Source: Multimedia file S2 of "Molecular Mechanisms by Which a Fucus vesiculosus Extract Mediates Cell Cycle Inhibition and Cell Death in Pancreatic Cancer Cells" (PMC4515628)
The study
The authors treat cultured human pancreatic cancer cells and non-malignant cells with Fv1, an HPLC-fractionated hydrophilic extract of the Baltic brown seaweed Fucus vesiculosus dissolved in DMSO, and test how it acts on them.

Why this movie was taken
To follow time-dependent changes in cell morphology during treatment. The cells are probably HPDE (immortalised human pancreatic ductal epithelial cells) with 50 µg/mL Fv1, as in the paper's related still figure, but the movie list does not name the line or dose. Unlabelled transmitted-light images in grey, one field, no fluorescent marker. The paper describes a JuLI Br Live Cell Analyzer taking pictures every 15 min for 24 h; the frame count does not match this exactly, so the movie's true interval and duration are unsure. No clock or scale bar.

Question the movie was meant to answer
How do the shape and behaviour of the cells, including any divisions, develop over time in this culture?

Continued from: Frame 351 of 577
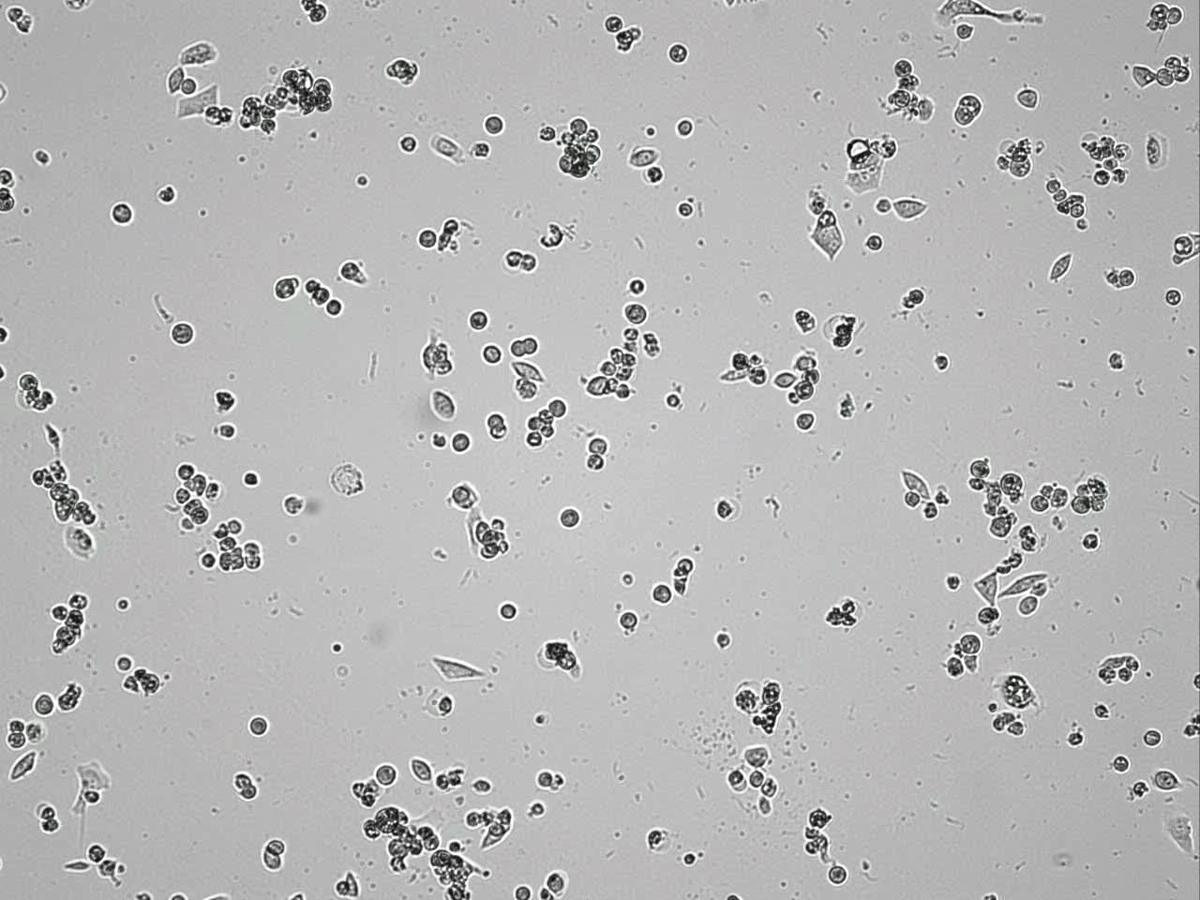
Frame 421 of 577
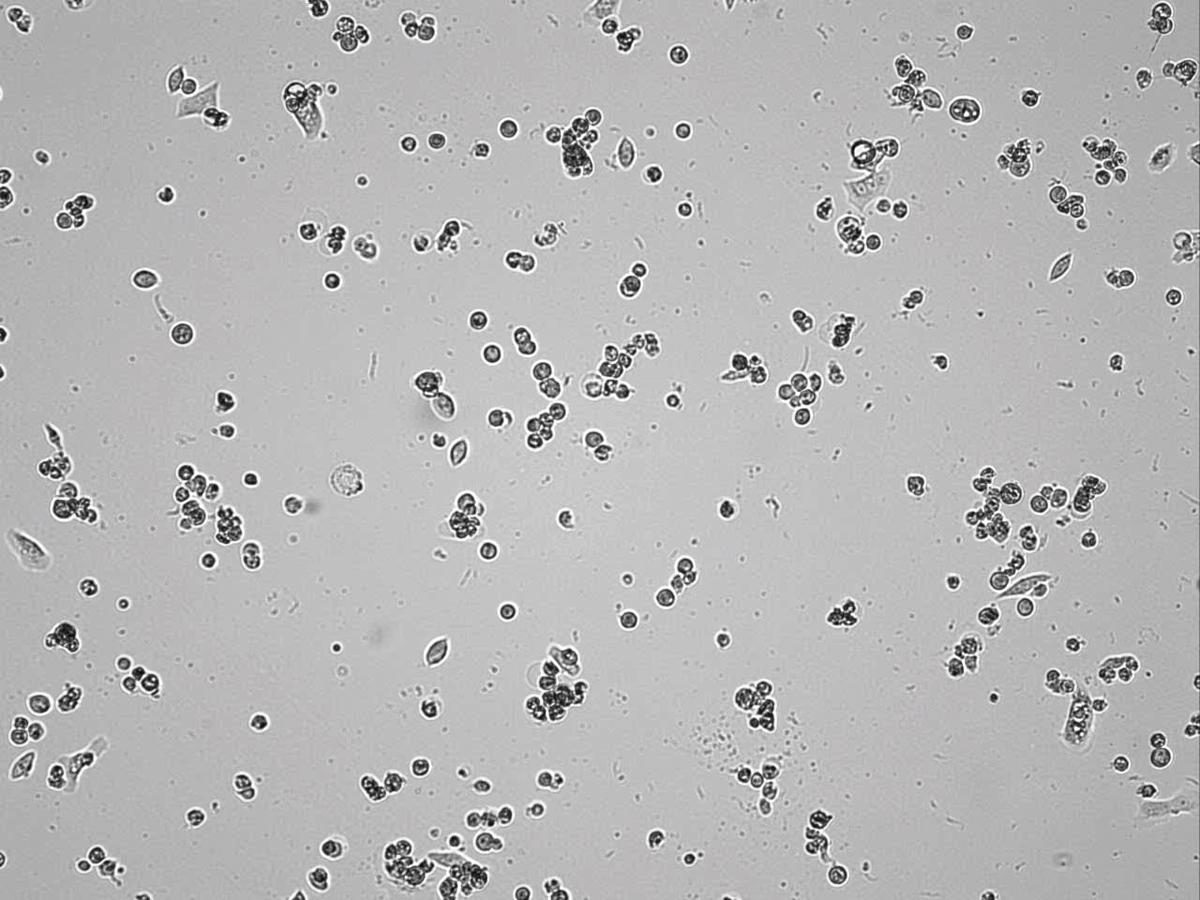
The cells are separating into weakly attached aggregates and a few individuals that still spread and crawl. A compact mass probably breaks off the lower-centre group, moves toward the centre as a unit and packs against a dark cell clump there. This fits cell–cell cohesion outlasting substrate grip, with drift or rolling as likely as active pulling. That dark clump had just opened into separate bodies beside a clear bubble, so overlapping cells may explain part of its density.

At upper left, the clumped spheres pack together, then leave while briefly tethered to the vacuolated cell beneath; that cell keeps its lamella, so it was anchored independently. Toward the lower right, the multivacuolated cell draws its skirt into a long body and crawls away, strong evidence that it is alive.

A lone wedge-shaped cell shortens, rounds and becomes a single spindle again, without dividing. Pale blisters appear on a few upper-left spheres, their fate undecided, while the granular ghost stays unchanged. No division is secure.

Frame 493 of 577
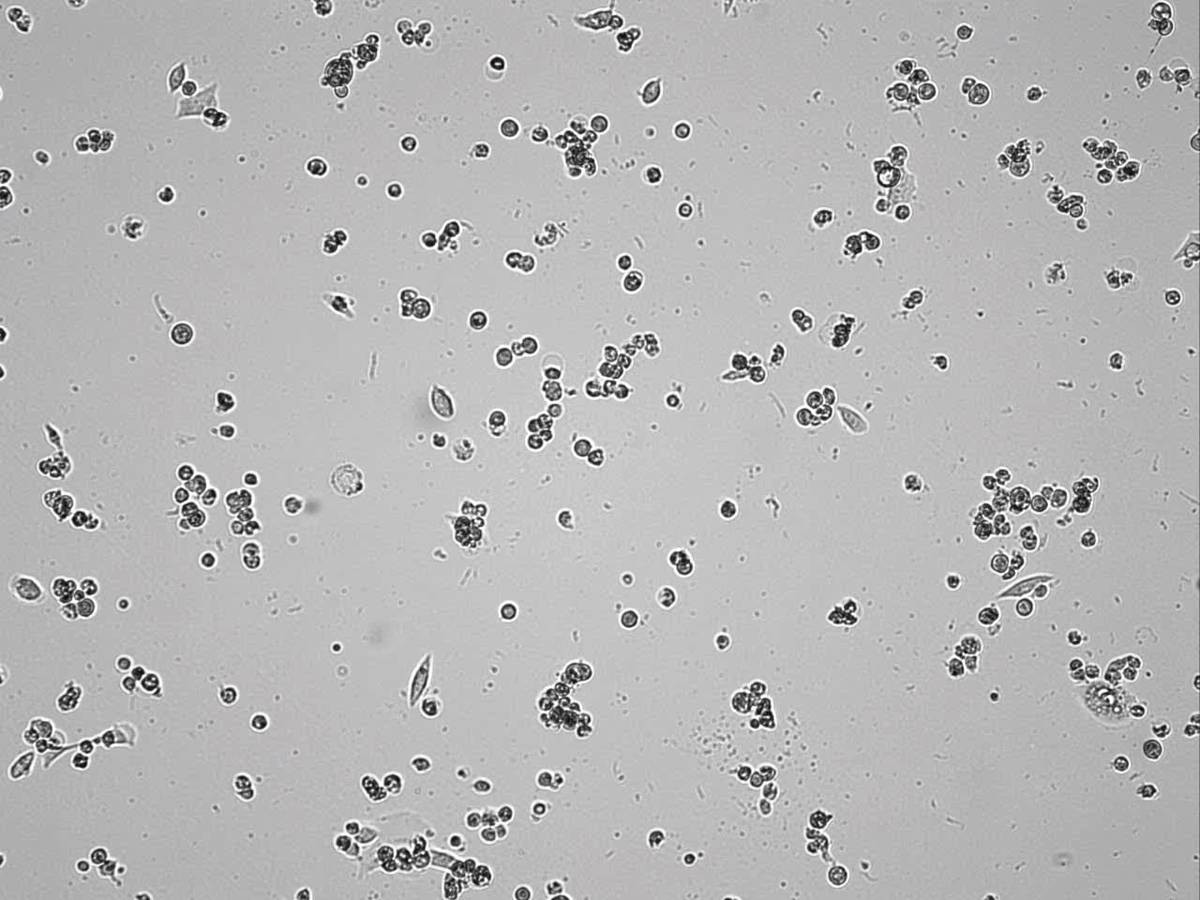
Two solitary cells now die in a clear order while others still spread, so death is being decided cell by cell. The ovoid cell near the curled remnant elongates until its tip touches it, then rounds, shrinks into a lumpy body, moves away and ends pale and granular. Nearer the centre, a lone spindle rounds, darkens, then within a few frames becomes a pale granular ghost. This second cell is the one whose furrow regressed earlier: it survived its failed division, respread as a single spindle, and died only much later, so failed cytokinesis was not immediately lethal, and any causal link is a guess. Both sequences resemble apoptosis with later membrane failure, though no marker confirms this.

Adhesion still differs between neighbours. A dark clump detaches from an ovoid cell, which stays anchored and broadens. The upper-left vacuolated cell loses its lamella and packs into a lumpy mass, whereas the lower-right one, still the original vacuolated host, flattens into a broad, granular fan. A wide lamella also emerges beneath the lower-centre group. The upper-left blisters disappear, leaving intact-looking spheres, so some were probably reversible. At upper right, a large vacuolated cell gives way to an unequal pair, but no division is secure.

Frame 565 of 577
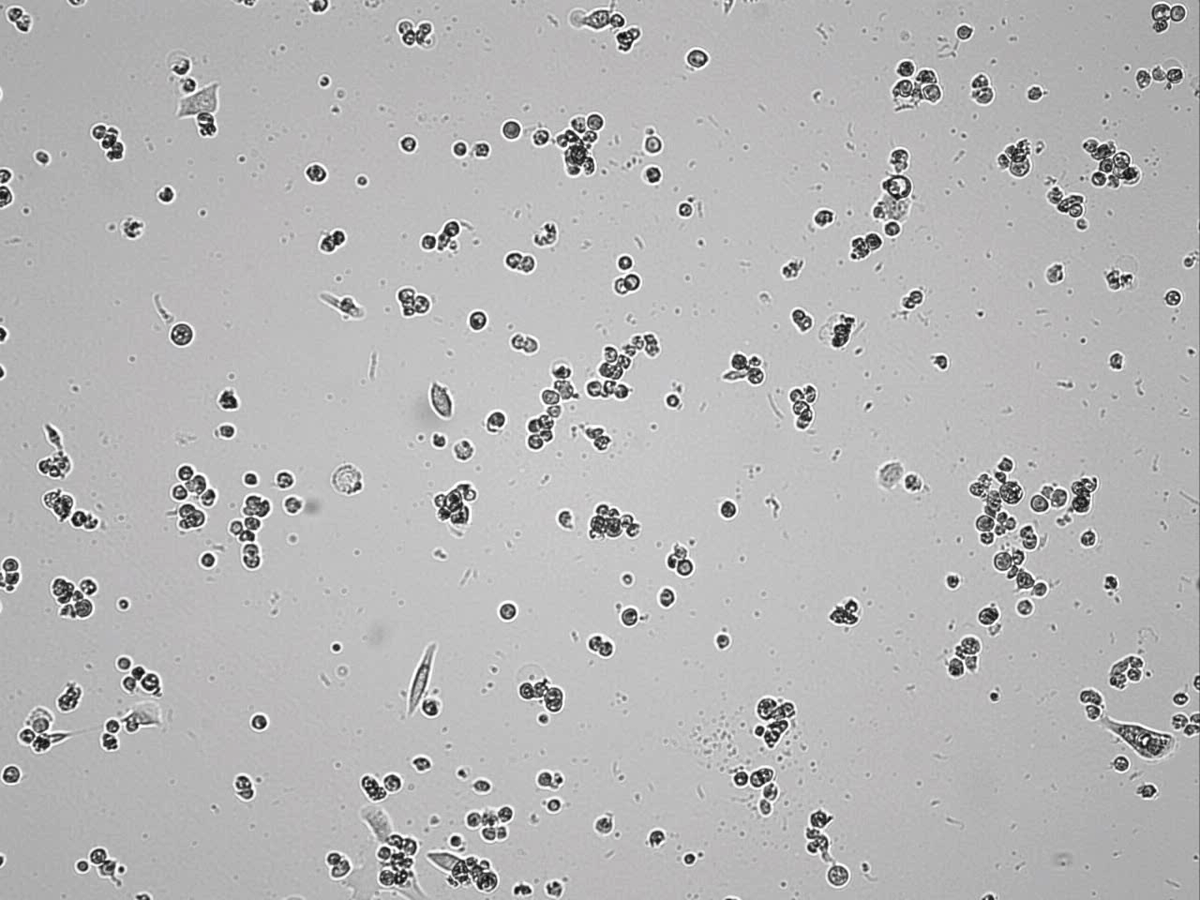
The cells' grip on the plastic keeps failing unevenly, and most of the culture has fallen still: roughly two thirds of the bodies stay in place and keep their size over about fifty frames, so they are either dead or no longer crawling. The lower-centre group holds at first, then splits: most of it leaves as one clump and travels quickly to the centre, while a few spheres stay behind beside a pale blister. Cohesion again outlasts substrate adhesion, with drift or rolling probable. The upper-left vacuolated mass has also gone, fitting detachment after it lost its lamella.

Just below the central chain, one of two neighbouring spheres swells a pale blister, which vanishes, leaving small lumpy bodies and granules. This resembles blebbing and rupture, so blisters are not always reversible.

In contrast, the lower-right vacuolated host turns its fan into a tapered, polarised body and moves, again showing it is alive. The ovoid cell leaves its cluster, rounds, re-elongates and ends pale and granular, so its fate is open. A right-hand spindle rounds abruptly among spheres. At the left edge, an elongated cell collapses within a frame or two into several lobes that rearrange every frame. This is vigorous blebbing after contraction and not a division into two.

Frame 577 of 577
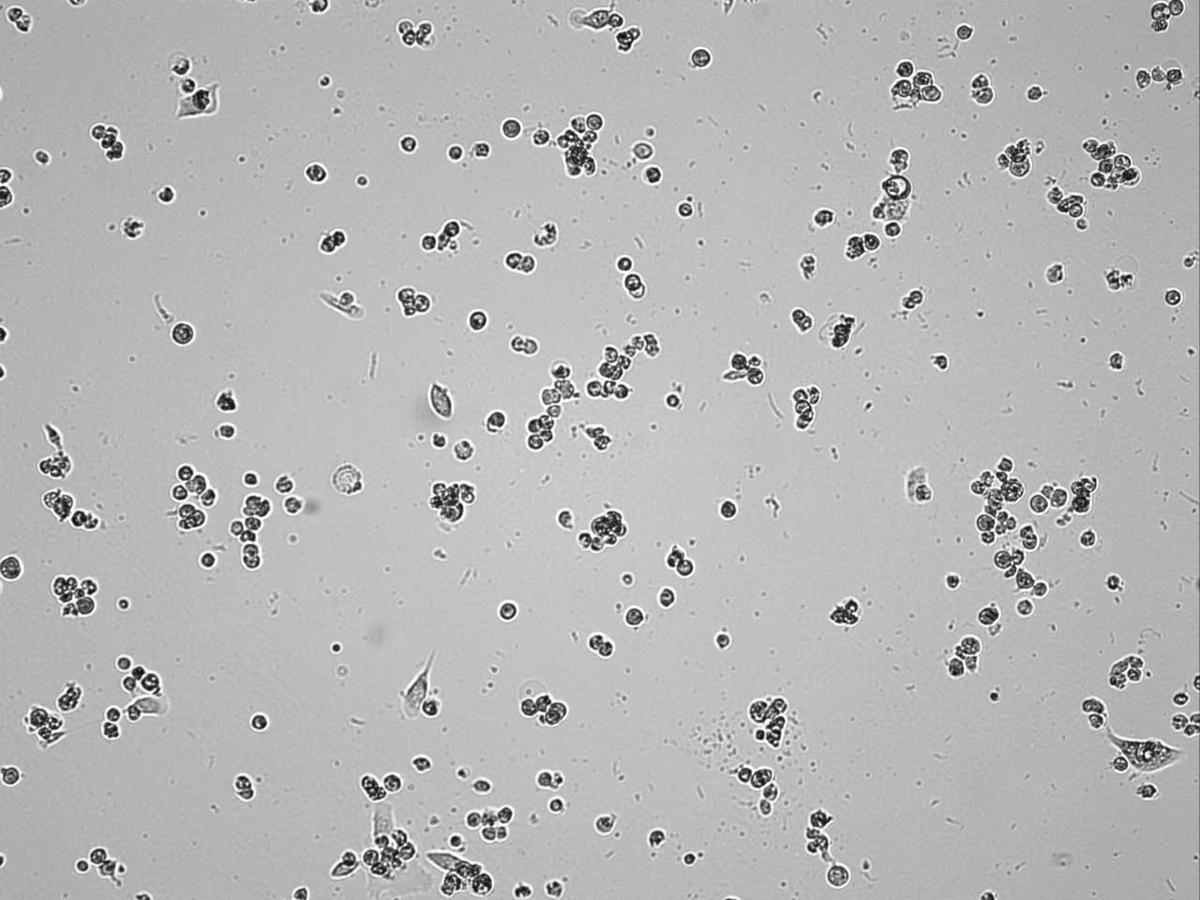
The cells end the movie mostly as still spheres and clumps with little grip on the plastic, while a few still work their cytoskeleton. The aggregate that had travelled to the centre turns through about a right angle, then packs tighter. This rolling about a weak attachment again shows cohesion outlasting substrate adhesion.

Spreading persists in a minority. The lower-left spindle shortens and broadens into a wedge, the lower-right vacuolated host extends new corners, and a cell beneath the lower-centre clump keeps its wide lamella. At upper left, dark spheres shift onto a flat cell, which stays anchored beneath them.

The lobes of the blebbing cell at the left edge draw back into one large, lumpy sphere within a few frames, so no daughters were made.

No division I followed ended in two separate, respread daughters. Cells could align and furrow, but the furrows regressed. Cover by cells has halved since the start (about 28% to 14% of the field), while the probable control, starting from similar cover, grew to confluence. That makes Fv1 the likely cause of the loss of spreading and growth, although dose, timing and file identity are not stated.

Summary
Adherent epithelial cells balance integrin grip and actin-driven spreading against actomyosin contraction, while junctions hold neighbours together. Times are frame numbers, because the true interval is unknown. At frame 1 many cells were spread in cobblestone islands, with spindles and spheres between them. The islands came apart by about frame 45. From 61 to 265 cells crawled, rounded, respread and exchanged partners, and some entered mitosis, but the cleavages I could follow reversed. Contraction gradually won: cover by cells fell from about 28% of the field to 17% by 265 and 14% at 577, and by 351 most cells were spheres or grape-like clumps, some of which later moved as units. Movement also died away: almost no bodies stayed in place for 48 frames before frame 97, but about half did from 289 and two thirds after 481. Scattered cells died through blebbing or by turning into pale ghosts (265-299, 421-493), without a synchronous wave, while a few still spread at the end. This is progressive loss of adhesion, motility and productive division.

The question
Shape: spread, grouped cells (frame 1) became scattered, motile cells (115, 199), then mostly still spheres and aggregates (351, 577). Division: cells rounded, some showed a metaphase-like bar, and furrowed into two equal halves, but in nine such events the halves re-fused into one cell, usually within three to nine frames (cleavage at about 58, 79, 84, 96, 109, 113, 126, 144 and 311). Several of these respread as a single cell. One further pair (178) rolled out of view. Other rounded cells respread without furrowing (155-175), and some multi-lobed cells were blebbing (191-199, 562-568). So mitosis started but cytokinesis failed, and the products are presumably binucleate. In the paper's other movie, very probably the control, cells starting at similar cover (26%) divided into daughters that separated and spread, and reached confluence. This points to Fv1, but dose, cell line and time scale are not stated, and two movies are not replicates.

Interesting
1. Furrow regression was the typical end of a division here. In other adherent cells, integrin adhesion is needed at the furrow [PMC3742740] and for abscission [PMC6702736], so poor grip could explain it; a direct effect of Fv1 on the contractile ring or midbody is equally possible. The re-fusion is secure, the cause a guess. One such cell respread and died much later (311, then 466). Test with H2B and membrane labels, midbody markers, and replating on fibronectin with and without Fv1.

2. Cell-cell cohesion outlasted substrate grip: whole clumps travelled (219-241, 351-421, 493-565). Integrin adhesion may fail before cadherin adhesion, perhaps leading to detachment-induced death. The pattern is fairly secure, the mechanism a guess. Test by imaging paxillin and E-cadherin with a caspase reporter.

3. Large vacuoles had different outcomes. One vacuolated sphere stayed intact until about 288, then ruptured within four frames. The large host with a round inclusion was present from frame 1, contracted to a dense sphere at 299, then respread with many vacuoles and was still crawling at 577. Engulfed cells, macropinocytosis or degeneration could explain the vacuoles; their persistence is secure, their nature unknown. Test with dextran uptake, LAMP1 and two-colour cell mixing.

